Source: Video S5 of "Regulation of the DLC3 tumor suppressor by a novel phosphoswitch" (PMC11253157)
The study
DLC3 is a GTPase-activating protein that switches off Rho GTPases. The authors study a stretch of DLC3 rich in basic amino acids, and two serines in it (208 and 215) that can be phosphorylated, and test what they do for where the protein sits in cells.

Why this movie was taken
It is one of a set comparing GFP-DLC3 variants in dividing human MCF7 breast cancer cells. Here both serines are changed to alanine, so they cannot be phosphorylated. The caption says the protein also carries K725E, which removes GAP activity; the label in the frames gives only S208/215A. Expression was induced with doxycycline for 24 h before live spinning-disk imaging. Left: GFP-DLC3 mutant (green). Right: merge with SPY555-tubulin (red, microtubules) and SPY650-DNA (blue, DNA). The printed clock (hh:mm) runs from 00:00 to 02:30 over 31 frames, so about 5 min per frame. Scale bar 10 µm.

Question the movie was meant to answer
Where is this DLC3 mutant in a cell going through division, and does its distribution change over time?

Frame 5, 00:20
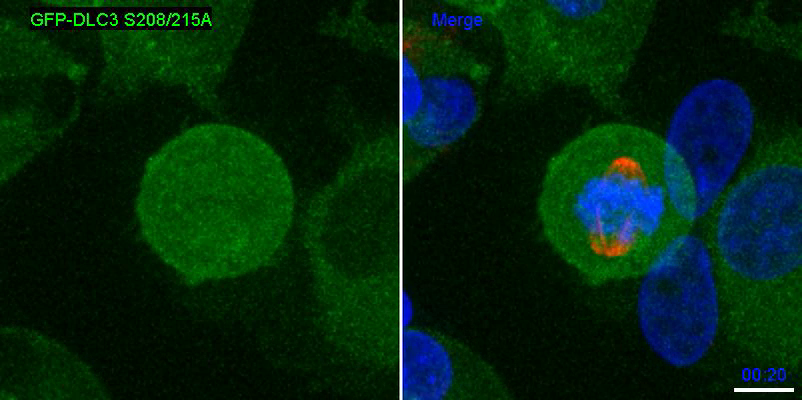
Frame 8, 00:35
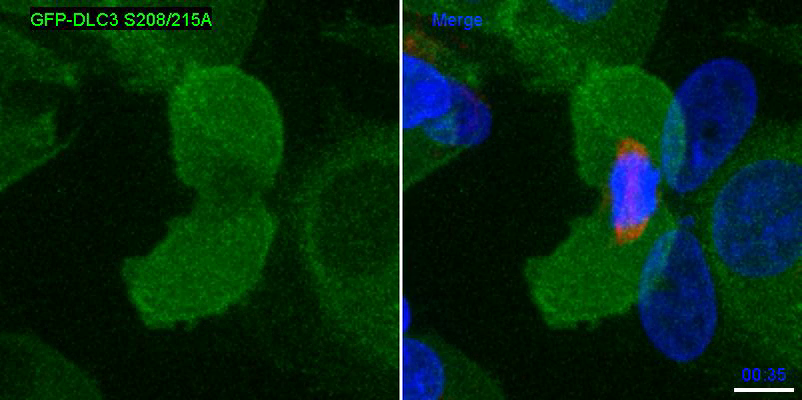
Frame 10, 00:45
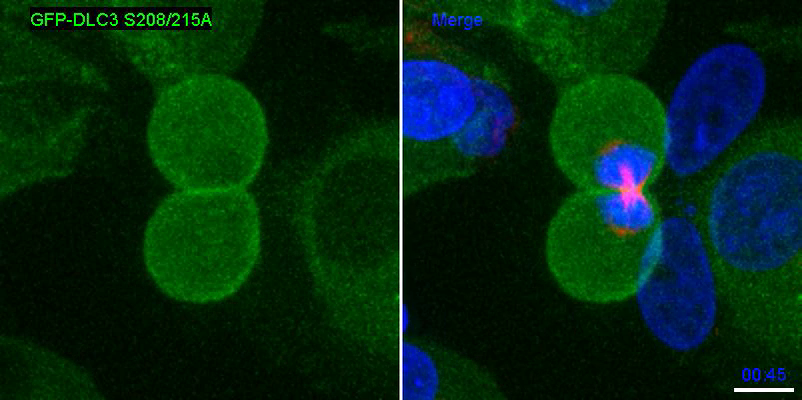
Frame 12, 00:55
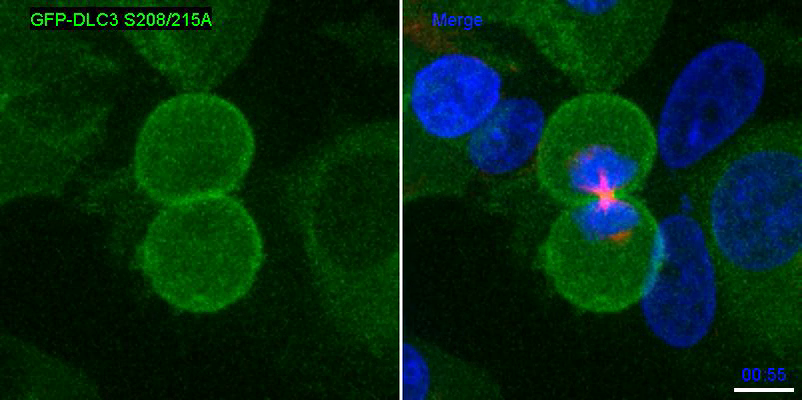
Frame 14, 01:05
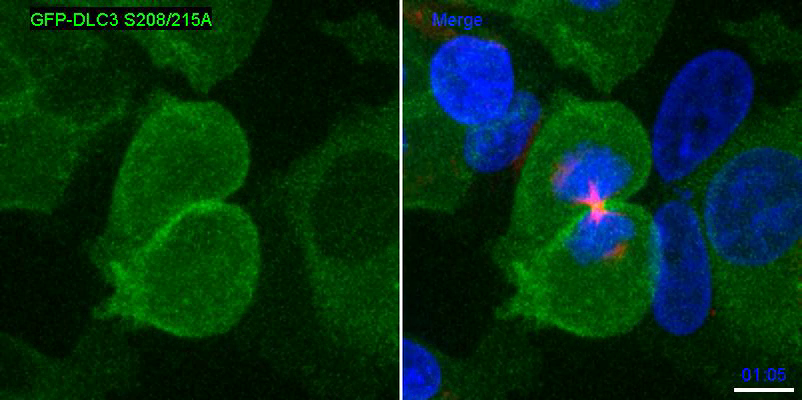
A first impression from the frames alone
The cell furrows around a chromosome mass that has not visibly separated, on a spindle that barely elongates. Seen: at 00:25 the chromosomes are a broad ragged band; at 00:30 the cell is already deeply indented, and at 00:35 the DNA is one elongated block. Two lobes appear only as the waist closes (00:40-00:45), with the poles still about 16 µm apart. Established: furrowing normally follows sister separation and is accompanied by spindle elongation. Inference: either anaphase began with incompletely aligned or entangled chromosomes, or mitotic exit outran segregation so that closure and the central bundle helped part the DNA. The 5 min interval and a tilted spindle could hide a brief clean anaphase. It need not be caused by the DLC3 mutant, since light, the DNA dye and the MCF7 background can do the same.

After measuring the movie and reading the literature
Cell pinched while its chromosomes looked unseparated
In one of five filmed breast cancer cells, the waist began to pinch while the chromosomes still looked like one block; the two sets were probably closer together than usual, but a slanted view could hide a small gap, so a true failure to separate is not shown.

The deciding test, an unclipped Z-stack, cannot be run here, so failed chromosome separation is not shown. What is seen, in 1 of 5 DNA-stained divisions (the only S208/215A one), is a cell whose waist starts to close while its DNA still looks like one mass.

At 00:25 the chromosomes are a ragged 16 by 7 µm band. At 00:30 the division plane is about 28% narrower with no DNA gap, and at 00:35 the DNA is a 12 by 8 µm block along the spindle. Lobes appear at 00:40 and separate objects at 00:50. Projected pole distance stays at 14-16 µm. In three comparison divisions a gap or near-gap is visible by furrow onset, although one (S208/215D) has a thin strand. The K725E cell is viewed almost end-on at that time and cannot tell us the order.

The strongest measurement is distance. Just after closure the sets are 7 µm apart, against about 12-15 µm in the three comparison cells. A two-disc projection model matches the 00:35 block only with a true separation of 6-8.5 µm at tilts from 0 to 55°. The two round daughters also limit the tilt to about 25°, if they just touch, although only one frame gave a usable fit. I therefore favour genuinely short separation, at about 65%.

Other evidence goes against the stronger claim that the chromosomes were joined. The spindle was tilted in metaphase, the central bundle overlaps the DNA as in the tilted K725E cell, and the model makes one unbroken block from separate sets at 25-35° of tilt. Nearly half the DNA pixels are clipped at 00:35. GFP over the DNA is lowest in that frame (0.75 of nearby cytoplasm), but clearly separated sets elsewhere reach 0.78. Joined chromatin is about 35%; steep tilt of an ordinary anaphase about 30%.

No cause was tested. The nearest known result is that SiR-DNA with imaging light produces heavy anaphase bridges and poor spindle elongation. This movie used a different far-red dye, SPY650-DNA, and the other four divisions used it too without the full sequence. Nothing here implicates the DLC3 mutation.

The paper's passages, Figure 4 and supplementary Figures S3 and S4 do not describe this anaphase. One small DLC3-depletion crop in S4B also has DNA filling the midzone region at 5 min, but it is unscored and I did not open its movie. The remaining value is a caution about one 'representative' division.

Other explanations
1. Ordinary anaphase hidden by a steep tilt (about 30%). FOR: ring-like metaphase DNA, projected pole distance growing 11.3 to 14.9 µm; bright tubulin overlaps DNA 0.61-0.96 at f9-f14, as in tilted mmc3 (0.54-0.95, f7-f10), against 0.00 in mmc4; mmc3 f6 shows anaphase can look like one disc. AGAINST: model and daughter circles above. WEAK POINTS: only f10 gave a usable circle fit; discs are assumed perpendicular to the spindle; cell and spindle axes may differ.
2. Joined, entangled or lagging chromatin (about 35%, within the committed reading). FOR: continuous mass, no sustained pole separation, low GFP. AGAINST: moderate tilt reproduces the outline; clipping; no visible bridge needed after f10.
3. Unaligned chromosomes at anaphase onset (possible contributor, about 15%, not exclusive): ragged f6 band, solidity 0.75, but tilt widens it too and no isolated chromosome is resolved.
4. Mitotic exit without sister separation (under 5%): two similar DNA masses end in two daughters.
5. Clean anaphase missed between frames, or pure display artefact (together under 5%).

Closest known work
PMC10509460 (opened, checks, passages): nearest. SiR-DNA plus imaging light gives anaphase bridges with a large amount of chromatin connecting the chromatids, obstructs segregation and cytokinesis, and slows spindle elongation (RPE-1 0.44 against 1.64; U2OS 0.23 against 1.25 µm/min). Same: continuous-looking DNA and no elongation under far-red imaging. Differs: SiR-DNA, not SPY650-DNA; other cell lines; here the masses part and bridging is not shown. Left as new: at most one possible MCF7/SPY650 example.
PMC1853238 (opened): Plk1 inhibition blocks anaphase B but leaves anaphase A normal and stops furrowing; here furrowing succeeds.
PMC5962532 (abstract only): SiR-Hoechst DNA damage responses.
PMC4686863 (abstract only): PICH loss plus topo II inhibitor, non-disjunction and aborted cytokinesis, avian cells.
One search found no DLC3 segregation paper.

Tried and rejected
- Claim in my first version that low GFP shows chromatin filling the waist: weakened after measuring all K725E-background movies; separated sets can be nearly as dim.
- Claim that tilt cannot explain the unbroken block: withdrawn; the model shows 25-35° can.
- f8 waist width from the GFP mask: invalid.
- Circle fits at f8, f9, f11, f12: unusable; only f10 kept.
- Bundle/DNA overlap as proof of tilt: not decisive, short separation also gives overlap. mmc5 overlap ignored because its DNA mask was empty at that threshold.
- mmc10 f1 'separation' and mmc5 f4 split are mask errors.
- Dye injury scaling with frames before anaphase: not testable, videos may be cropped in time.

